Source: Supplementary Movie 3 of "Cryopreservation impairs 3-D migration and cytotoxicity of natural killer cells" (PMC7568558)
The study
The authors expand NK cells from human donor blood for 14 days, use them fresh or after freezing and thawing, and compare their movement and their action on K562 leukemia target cells, including in 3-D collagen gels.

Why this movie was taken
It illustrates the 3-D cytotoxicity assay and its automated image analysis. Fresh expanded NK cells and K562 cells are mixed in a 1.2 mg/ml collagen gel. Left: bright-field minimum intensity projections through the gel depth, enlarged around a K562 cell; cells at different depths can appear to overlap. Right: the same view with the output of a convolutional neural network, used as a prescreening tool. Colours are computer labels, not stains: blue, live K562; orange, dead K562; red, motile NK; green, non-motile NK; magenta, contact between cells. Labels can be wrong. Assay imaging is at two frames per min for 15 h; the printed clock runs from 00:00:00 to about 14:56:00. Scale bar 10 µm.

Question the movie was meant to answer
How do the NK cells and the K562 cell behave over time, and how does the network label them?

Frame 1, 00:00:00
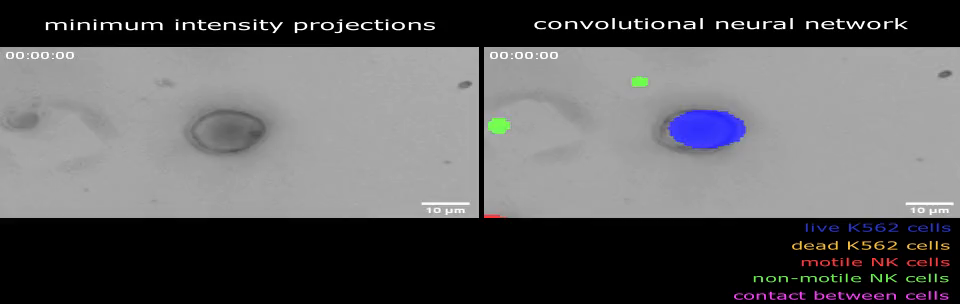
A K562 leukemia cell sits embedded in collagen with expanded NK cells scattered around it, so the NK cells must crawl through the fibre network to find their target. K562 cells are known from other work to be easy NK targets: they carry almost no MHC class I to engage inhibitory receptors, and they display ligands for activating ones such as NKG2D and NKp30. On contact, an NK cell normally forms a synapse and releases perforin and granzymes, or engages death receptors, and the target dies over minutes to hours. In a gel, killing therefore depends on search as well as on lytic power, and this assay follows both for 15 hours.

At the start the target looks intact: the K562 cell is round, about 15-16 µm across once the vertically squeezed display is allowed for, with a smooth, continuous border and no blebs, and the network calls it live. No contact is labelled. A small dark spot at its edge could be internal structure or something overlapping at another depth. Two spots are classed as non-motile NK cells. One is only a faint smudge that may be debris. The other lies where a small, dark NK-like body is seen in the bright-field view, but the network panel's own image shows no cell there, so the label may not refer to it. A motile NK label just enters the field's edge. A single frame cannot confirm movement, so these motility calls remain provisional.

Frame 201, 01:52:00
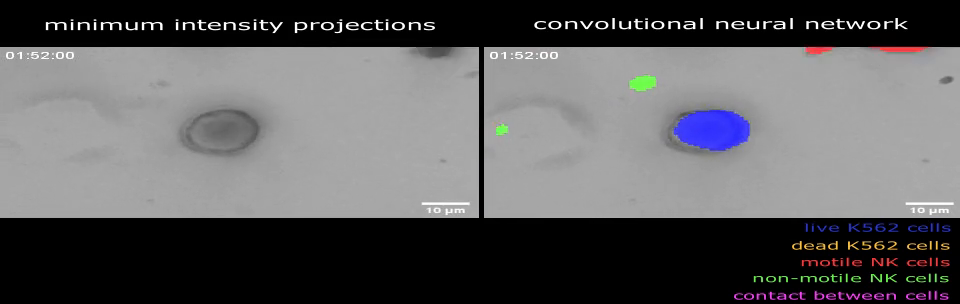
The NK cells are searching the gel and have already touched the K562 cell once, while it remains a viable target. An NK cell enters from below at 00:06, lies stretched against the target's lower-right border at 00:08, where the network marks a contact, and by 00:10 is already about 20 µm farther on. A second motile-labelled NK cell crawls in from the right at 00:28, comes within several micrometres at 00:36 and leaves above by 00:42. Their stretched, changing shapes fit amoeboid migration, in which actin and myosin squeeze the cell between fibres. Other motile-labelled NK cells pass from 01:12, some at the field edges and one below the target at 01:24-01:32.

A touch this short probably ends before a lytic synapse can mature, and overlap in depth cannot be excluded. The K562 cell keeps its smooth, rounded border, without blebbing or shrinkage, supporting the live label.

The dark NK-like body seen at the left at the start is gone by 00:02, so it moved. The non-motile label that keeps returning there falls on pale, empty gel. The smudge above the target stays put, more like debris than a resting NK cell. The dark spot on the K562 cell has also gone, without visible damage.

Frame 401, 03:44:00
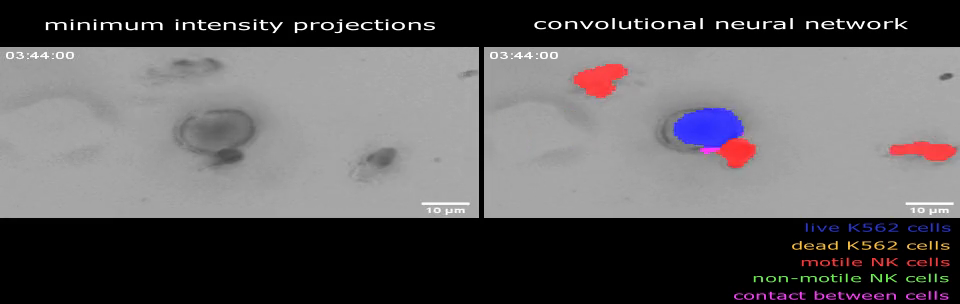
An NK cell has now reached the K562 cell and is crawling over its border, so the encounter moves from search to possible attack. It arrives at the upper right by 03:40, sits at the lower right at 03:42, and by 03:44 is a compact, dark cell at the lower border, with contact labelled there. Sliding round the target fits motile scanning, which IL-2-activated NK cells do while conjugated in other work (PMC3945532), rather than firm arrest. If the touch is real rather than overlap in depth, receptor engagement may be recruiting actin and lytic granules toward the interface; neither is visible here.

Traffic has also increased. NK cells pass at 02:04-02:10, near the right edge at 02:34-02:48, and from 03:00 one curves around the right side of the target at a distance and lies stretched below it at 03:24. Several are present from 03:36. This could be chance or recruitment. The NK labels miss their bright-field bodies because the network panel shows the previous two-minute step; with that shift allowed for, the labels follow the NK cells closely.

The K562 cell remains rounded and unblebbed, so contact has not yet visibly damaged it. The fixed smudge loses its label while still faintly visible, further weakening its NK classification.

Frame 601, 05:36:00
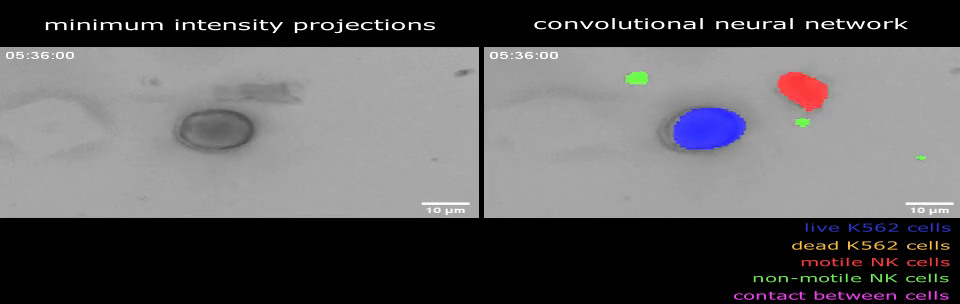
The K562 cell survives its longest encounter so far and several further touches. The NK cell at its lower border is still there at 03:46 and has left by 03:48, so contact lasted about six to eight minutes and probably ended without a sustained attack. Either the cells only overlapped in depth, the NK cell disengaged before releasing enough perforin and granzyme, or the hit was sublethal. In cytotoxic T cell work, sublethal hits add up in non-hematologic tumour cells, whereas B lymphoma cells die in a yes/no manner (PMC8410835), so accumulation is not certain for a leukemia cell.

NK cells keep searching. A faint, stretched one abuts the target's lower-right edge at 04:40, which the network marks as contact one step later, and another rounds the target at 04:54-04:58, touching its right border at 04:56. From 05:24 one NK cell crawls in from the left, passes just below the target at 05:28-05:30, and curves round to lie above it at 05:36, at about 6-12 µm/min. The network marks contact below although a gap of 2-3 µm is visible, so its contact label can mean proximity.

The target stays smooth-edged and unblebbed. The fixed smudge is again called a non-motile NK cell, as is a tiny speck; both are more probably debris.

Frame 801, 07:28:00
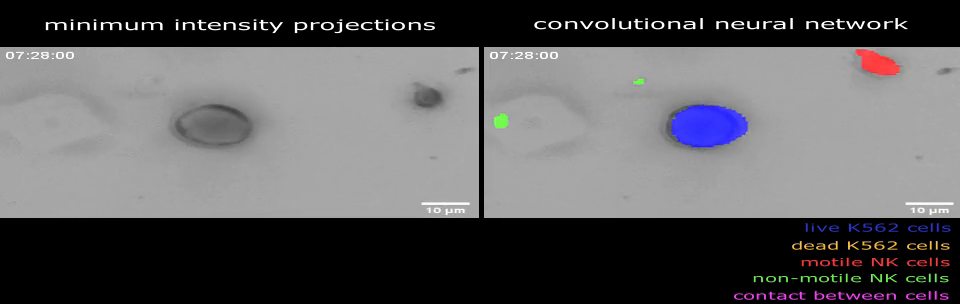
The K562 cell stays viable through a series of brief NK touches, none of which turns into arrest. The NK cell above the target moves off at 05:38. One reaches the top border with a trailing tail at 05:52, lies at the lower right at 05:54, with contact labelled, and is gone by 05:56. Two NK cells come in together at 06:22-06:26, one pressing on the left and then the lower border, the other abutting the upper right, and a third lies against the lower left at 06:36-06:38 before leaving with a tapered rear. Contact is labelled in each bout, yet each lasts only a few minutes. In other work, LFA-1 binding and activating receptors arrest an NK cell before it polarises its granules; here the cells may have passed at another depth, or touched without enough signal to stop.

Patrols are intermittent: almost none is near between 06:44 and 07:22, apart from one crossing far to the left at 06:56, and a compact NK cell lies to the upper right at 07:28. Allowing for the network panel's two-minute lag, the motile labels fit the crawling cells.

The target's smooth, round outline and steady size still support the live label; small dark spots at its border shift without growing into blebs. The non-motile label in the pale left-hand area has no clear cell beneath it.

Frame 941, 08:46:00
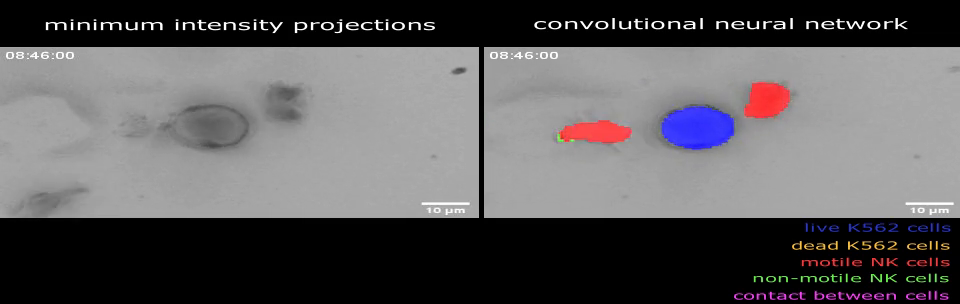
The K562 cell goes through a long lull and then NK cells close in on two sides, still without visible injury. One NK cell comes close to the left border at 07:34, drawing a contact label across a visible gap, and leaves by 07:38; another passes on the right at 07:42-07:52. None is near from 07:54 to 08:32. Then an NK cell enters from above at 08:34, stretches to about 20 µm by 08:38-08:42, crawls down beside the target and slows sharply, so that at 08:44-08:46 it sits almost still, only 1-3 µm from the upper-right border. Its two lobes at 08:42-08:46 therefore belong to one cell that crawled in, probably shortening as it stops. A second, faint, granular NK cell crawls in from the left from 08:36, and by 08:46 a thin extension seems to reach the target's border. The extension could be an actin-driven protrusion probing the target, or an overlap in depth.

Stopping beside the target differs from the earlier passes and fits the arrest that precedes a synapse, though no contact is labelled yet. Two arrivals after some 40 quiet minutes fit intermittent search, though recruitment remains possible.

The target keeps its rounded outline and size, apart from a brief unevenness at its lower border near 08:00 that is gone by 08:12, and a dark spot there from about 08:18. The repeated non-motile label in the pale area still has no convincing cell beneath it.

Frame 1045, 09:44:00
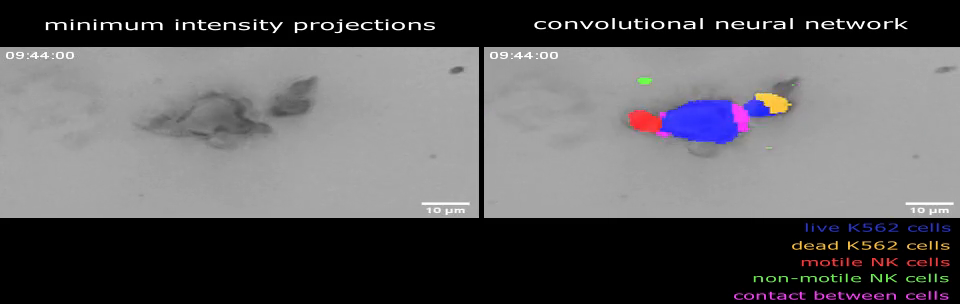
NK attack on the K562 cell now becomes sustained, and the target begins to die at the end of this hour. At 08:48 the left-hand NK cell is close by and the target's left border is frayed, with small pale lobes; by 08:50 the material is on the upper-left border and contact is labelled. From 08:56 a pale, rounded body of about 6-7 µm sits over a gap in the target's outline, shifts slowly around the top to the upper right, shrinks by 09:18 and is nearly gone by 09:26. It could be an NK cell held at a synapse or an early bleb from the target. A pale bubble at the lower left at 09:20 turns granular by 09:22. The NK cell that arrived from above stays 1-3 µm from the upper-right border all hour, so it has arrested. Activated NK cells stay conjugated to targets for about an hour on average in other work (PMC3945532), so this timing fits a lytic encounter, though granule release is not visible.

The outline closes into a thick, smooth circle by 09:34. Collapse then starts: the target shrinks from about 15 to 13 µm at 09:36, pale lobes bulge on several sides by 09:38, and by 09:44 the body is angular. This fits blebbing, as caspases activated by granzymes or death receptors drive cortical contraction.

The network still calls most of the target live, with one brief partial dead call matching 09:36. Its dead-K562 label on the arrested NK cell is wrong, because that body crawled in.

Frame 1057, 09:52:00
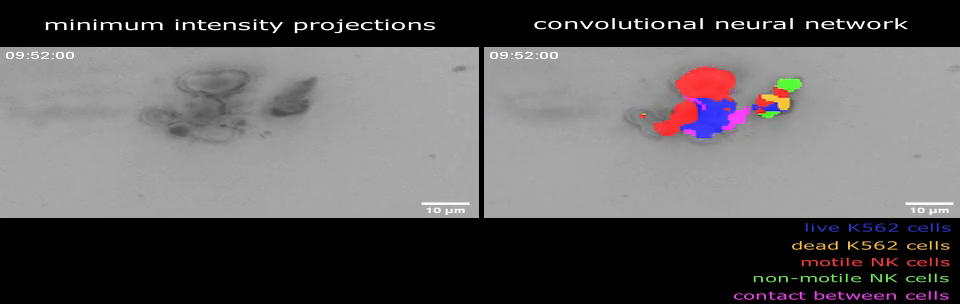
The K562 cell is now probably dying: the blebbing that began minutes ago becomes violent and breaks up its outline. A pale lobe emerges from its top by 09:46 and swells into a large oval, about 15 µm wide, joined to the body by a narrow neck at 09:52. Lobes at its left and below persist, while the central body becomes smaller, crumpled and fragmented-looking. Lobes inflating in several directions from one cell favour blebbing over draped NK cells, and argue against division.

In apoptosis, caspases cleave ROCK1, which is needed for forceful contraction and blebbing (PMC8087448), so actomyosin contracts and pressure pushes detached membrane outward. The largest, pale lobe could also be ballooning from perforin damage or early lysis. NK attack is the likely trigger: one NK cell has been arrested 1-3 µm from the target's upper-right border for over an hour, and another worked at its left border from 08:46. No lytic hit is visible, so neither can be named as the killer.

The network switches the target between live, dead and motile NK, and calls the upper lobe a motile NK cell, so its labels and contacts here are unreliable. The arrested NK cell hardly moves while the target collapses beside it.

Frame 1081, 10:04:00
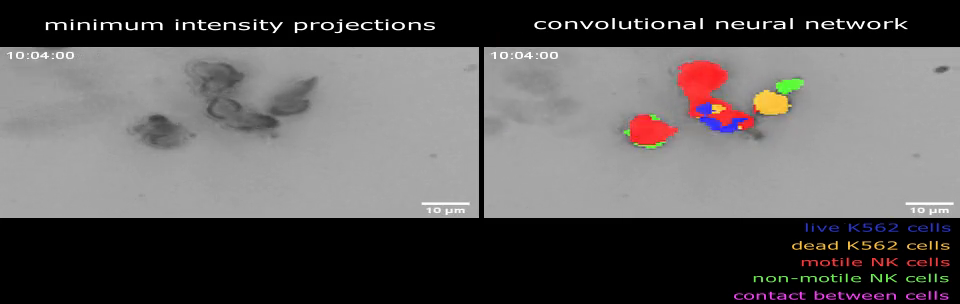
The K562 cell appears to be breaking apart, the stage after blebbing in which actomyosin contraction can pinch a dying cell into apoptotic bodies. Its upper lobe rounds up and looks almost detached at 09:56-09:58, then becomes smaller, darker and crumpled, and seems rejoined to the centre by 10:04. The lobes at its lower left gather into a granular mass that separates by 09:58-10:00, opening a clear gap of several micrometres. The remaining central body stretches into a ring with a tail that reaches toward the arrested NK cell at the upper right, and the smooth, round outline is gone.

The separating mass can be followed back to lobes that bulged from the target, so it is most probably K562 material. An NK cell hidden among them is still possible, since nothing marks the two cell types apart. No intact target remains, making death likely, though membrane rupture is not shown.

The network calls most pieces motile NK cells, probably mistaking small, shape-changing fragments for crawling cells. It also labels the stationary upper-right body partly dead K562, although that body is an NK cell that crawled in about 80 minutes earlier and stopped.

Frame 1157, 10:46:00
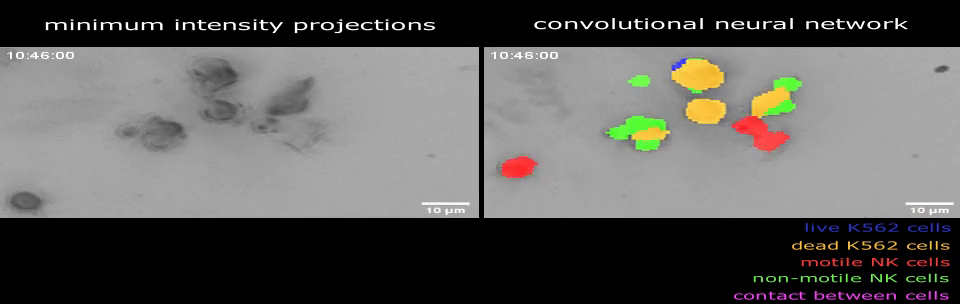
The K562 cell's collapse has slowed into what looks like post-mortem disintegration, as expected once actomyosin contraction runs down and its remnants lose integrity. The upper and left-hand masses keep their places for 42 minutes, while the left one still changes its lobes, which fits a dying fragment better than an NK cell crawling away.

The clearest change is in the central body's tail: still compact at 10:26, it turns beaded by 10:32-10:34 and is scattered granules by 10:46, leaving a small, rounded remnant. The tail is probably breaking into apoptotic bodies or lysing. A faint, streaky body beside it from 10:40 shifts and bends between frames, so it is probably a thin, slow NK cell, although debris is possible.

Search continues through the wreckage. A blurred NK cell comes in from above at 10:22, lies between the upper, central and left-hand masses at 10:24, and a stretched one leaves below the left mass at 10:28, probably the same cell passing without stopping. The network's motile call and small contact mark among the masses at 10:26, one step late, match this cell, but its live call on the tail is wrong. Other NK cells cross the lower field from 10:28. The remnants are increasingly called dead K562.

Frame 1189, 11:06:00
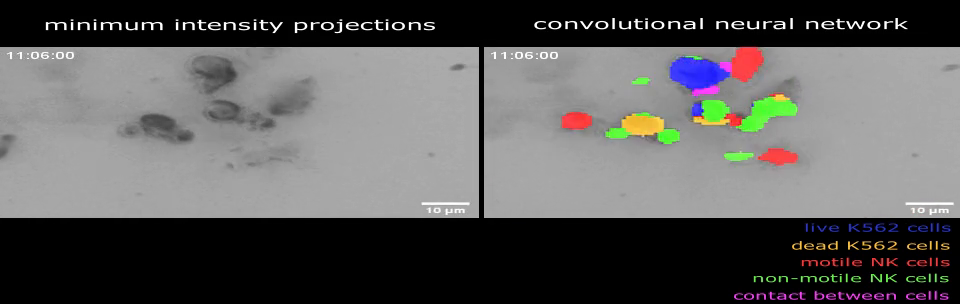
An NK cell probably crawls across the K562 remains, showing that search continues after the target has broken up. A faint, stretched NK cell nears the left-hand mass at 10:50-10:52 and reaches its edge by 10:54. The mass then looks larger and darker, and the network briefly calls all of it a motile NK cell. By 11:02 an elongated body extends from its far side, and by 11:06 the mass is left compact, dark and knobbly. Passage over or through it fits best, with traction probably reshaping soft, dead material, though overlap in depth is possible.

The thin, streaky body beyond the granules drifts slowly downward while changing outline, which fits a flattened, slow NK cell better than loose debris. The upper and central remnants stay put, while the arrested NK cell at the upper right turns paler and more diffuse, perhaps losing contents or focus.

The network returns much of the upper mass to live at 10:54 and again at 11:06. The contacts it marks at 11:06 fit a faint NK cell that lay beside this mass at 11:04, but the mass's crumpled form has not recovered, so misclassification is likelier than survival.

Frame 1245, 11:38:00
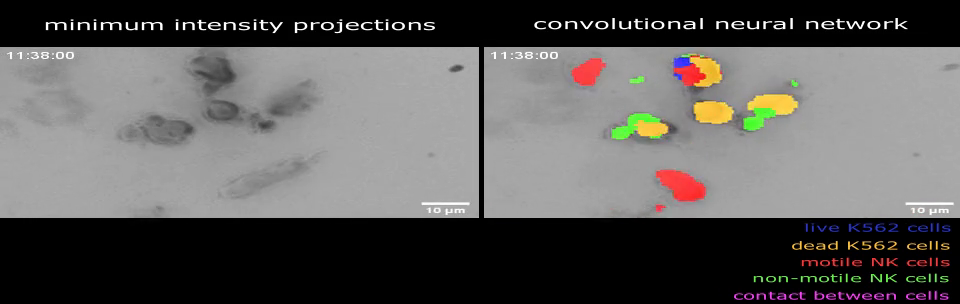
NK cells continue to search around the K562 remains, and one brushes them, but none visibly stops to engage them. A faint, streaky NK cell thickens below the remains by 11:16, two separate bodies are present at 11:20 and 11:32, and one stretched to roughly 25 µm lies there at 11:38. At 11:34 an NK cell lies against the outer side of the left-hand mass, and is away to the upper left by 11:36. Such rapid shape changes fit amoeboid crawling, with actomyosin squeezing cells through collagen pores, although I cannot tell whether these are the same individuals.

The remains are largely immobile. The left-hand mass turns from dark and compact to paler, with rounded lobes by 11:36, probably as membranes fail and contents leak (secondary necrosis), though the passing cell or focus could contribute. The upper and central remnants persist without recovering an intact cell shape.

The network drops the upper mass's whole-body live call by 11:10, then calls most of it live again at 11:28-11:30, then splits it among live, dead and motile NK. The mass itself hardly changes, so these swings are classification errors. The other remnants are increasingly called dead K562, as is the arrested NK cell at the upper right.

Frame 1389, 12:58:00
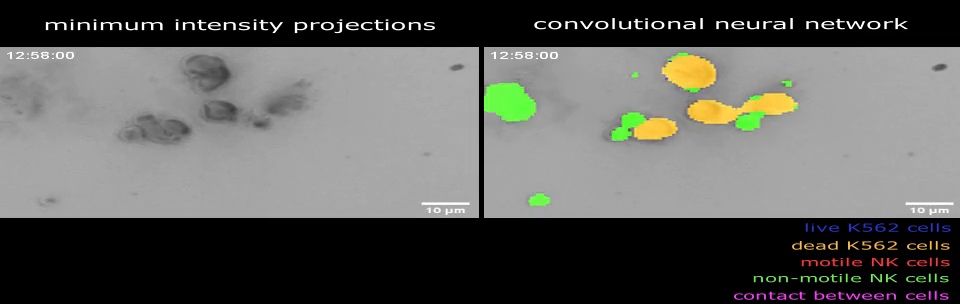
The NK cells keep moving through the gel without settling on the K562 remains, which now look inert. By 11:50 the stretched NK cell below has given way to at least two bodies. An NK cell touches the left-hand mass at 11:52-11:54 and has gone by 11:56. Another lies above the upper mass at 11:56-11:58, where contact is labelled one step later, and at 12:04 a dark, compact one abuts the upper-right body, then is at the far right by 12:06, leaving that body essentially unchanged. Such brief touches are consistent with dead material offering too little signal to arrest an NK cell, though overlap in depth is possible.

A broad, granular body, probably an NK cell, is at the lower left by 11:58, drifts to the edge by 12:16 and then crawls steadily upward, at about 0.9 µm/min between 12:24 and 12:56. It is roughly ten times slower than its fastest neighbours, and its frequent non-motile label is therefore a threshold error or a slow-cell call, not true arrest. The speck left below, also called non-motile NK, could be debris or shed membrane.

The remains keep their places and crumpled forms. The upper mass loses its last live and motile fragments and is called almost entirely dead K562 by 12:58, supporting death.

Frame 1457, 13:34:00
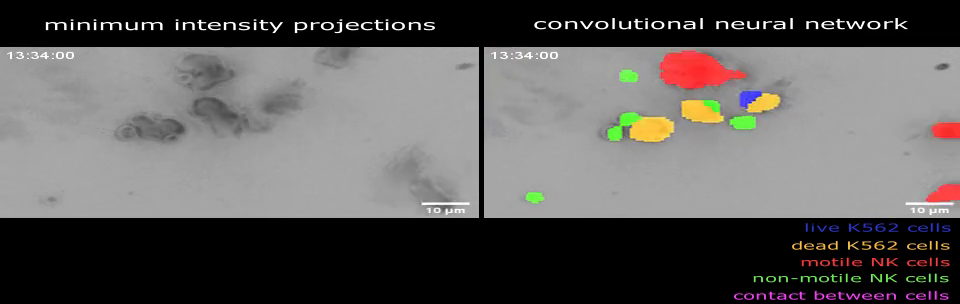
An NK cell has probably crawled across the upper mass and onto the central K562 remnant. A pale NK cell comes in above the upper mass at 13:28, darkens its top edge at 13:30 and stretches round its right side at 13:32. By 13:34 the central remnant, compact until then, is long and curved, with a lobe reaching toward the old granules. Dead material cannot extend itself this fast, so a migrating NK cell lying over it or dragging it fits best, and it may be the same cell, though overlap in depth is possible. The network panel, one step behind, cannot yet show this last move.

NK traffic also revives: a pale, oblong cell passes below and to the right at 13:02-13:06, a two-lobed body is at the upper right at 13:24-13:26, and others lie at the upper and lower right by 13:34. So at least some NK cells still migrate after more than 13 hours. The granular body at the far left keeps moving up and leaves, confirming that its non-motile label was wrong.

The upper mass stays in place. Its change from dead K562 to motile NK by 13:34 has a real cause in the NK cell that lay over it, although the network spreads the label over the whole mass. The live patch on the upper-right body is unconvincing.

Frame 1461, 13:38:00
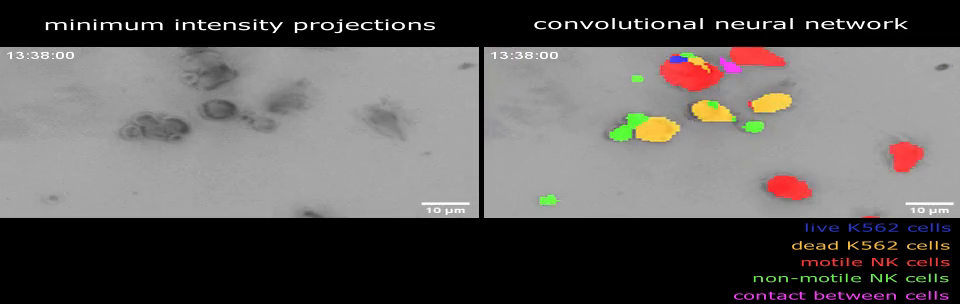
The NK cell over the central K562 remnant has moved on within about two minutes, as expected if dead material gives it too little signal to arrest. By 13:36 the remnant is again a compact ring, with beaded granules beside it and no recovery. The network panel at 13:36, one step late, shows that the curved body was called motile NK, with contact. The accompanying live call on the upper-right body reverts to dead K562 by 13:38, so it was probably an error.

A dark, oval NK cell lies well below the remnant at 13:36 and reaches the field's lower edge by 13:38. Travel from the remnant would need about 18 µm/min, faster than the roughly 12 µm/min reached by isolated NK cells in this movie, so it is more probably one of the pair seen at the lower right at 13:34.

To the right, an NK cell advances about 14 µm up and toward the remains in two minutes, trailing a pointed rear that fits a contracting uropod. A faint, stretched NK cell also crosses beside the upper mass at 13:36. Both show that the gel around the remains is still being searched.

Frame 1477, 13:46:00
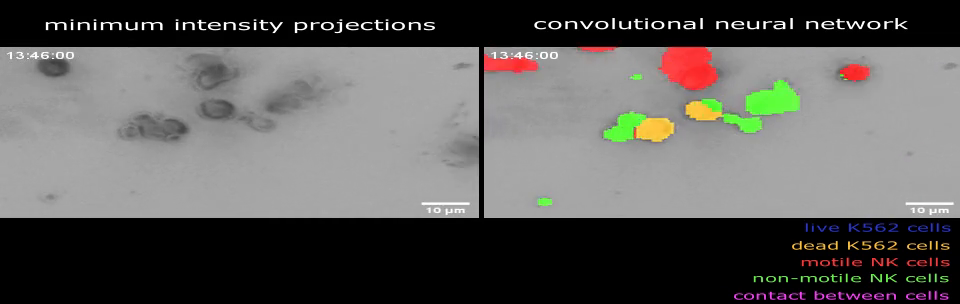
The NK cells keep making fast, brief visits to the remains rather than settling, so search still outlasts the target's death. The cell advancing from the right has left its earlier place by 13:40, when a dark, compact body lies against the upper-right body. If that is the same cell, it covered roughly 23 µm in two minutes, about 12 µm/min, at the top of the range for isolated NK cells here. The compact body is gone by 13:42, as an elongated one extends from the upper mass; this could be the same NK cell moving on or another arriving. A round NK cell appears beyond the remains at 13:44, and others enter at the far upper left and right edge by 13:46.

The left-hand and central remnants barely change. At 13:46 the upper-right body looks more lobed and drawn out, because a pale NK cell now overlaps its outer end. The network, one step behind, switches this body among dead K562, motile and non-motile NK, with a brief live patch; only the motile label matches a visiting cell. The contacts marked beside the upper mass from 13:38 to 13:42 also fit NK cells passing there. The non-motile label along the granules probably marks debris.

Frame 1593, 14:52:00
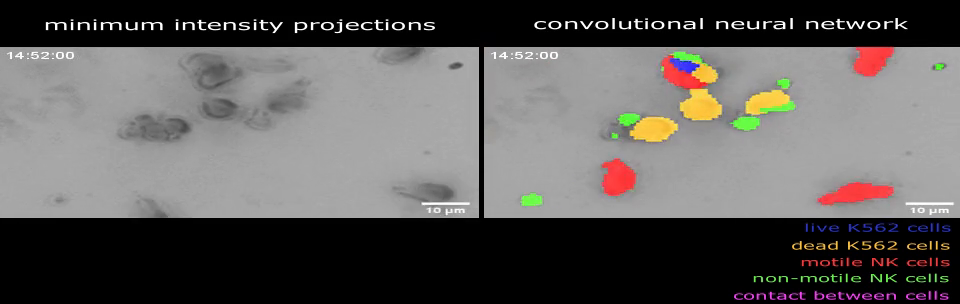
The NK cells remain migratory almost 15 hours into the assay, and repeatedly cross the K562 remains without staying. One reaches the upper-right body at 13:52, lies between it and the upper and central masses at 13:54, is an oval cell between the upper and left-hand masses at 13:56, and is clear of the remains by 13:58. Another enters above the upper mass at 13:56-13:58, slips between the central and upper-right masses at 14:02, lies over the granules at 14:04, and by 14:08 is stretched out at the lower right, moving at about 5-6 µm/min. The network labels contact as such cells pass the upper mass, at 13:48 and 13:58-14:02, but none lasts, so this is search without arrest. Others pass on both sides to 14:52, when three are near the field's edges and a faint one lies beside the upper mass.

The remains keep their positions and never regain a K562 outline, supporting irreversible death. The upper-right body, an NK cell that arrested before the target died, has not left either and is much paler than soon after the collapse, so it may itself be dead or exhausted. Live patches on it at 13:56 and 14:04, and on the upper mass from 14:14, are therefore probably errors. The persistent speck at the far upper right, called non-motile NK, is too small for a whole cell and is probably debris.

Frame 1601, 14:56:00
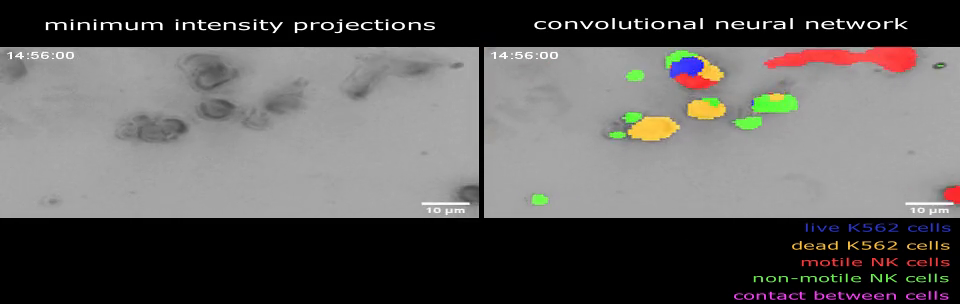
The NK cells are still crawling in the last four minutes, and no newcomer arrests on the K562 remains. A faint, stretched NK cell beside the upper mass at 14:52 appears to move away from the remains by roughly 10 µm every two minutes, meeting a second NK cell that barely shifts. By 14:56 they touch or overlap in depth. The network, showing the previous step, merges them into one motile band of about 30 µm, probably two cells. At the lower right, another NK cell advances with its tapered rear trailing, then barely moves where it is cut by the field's edge, which could be stop-and-go migration.

The remains stay crumpled and in place, so the live patch that enlarges on the upper mass at 14:54 is probably false. The upper-right body's switch to mostly non-motile NK fits its history best: it is an NK cell that crawled in at 08:34-08:44 and has not moved since.

Overall, the target withstood nearly nine hours of brief NK visits. It collapsed only after NK cells arrived at 08:46 and one stayed beside it, about 50 minutes before blebbing began. NK attack is therefore the likely cause, though the lethal hit was never seen. The network follows crawling NK cells well, one step late, but labels fragments unreliably.

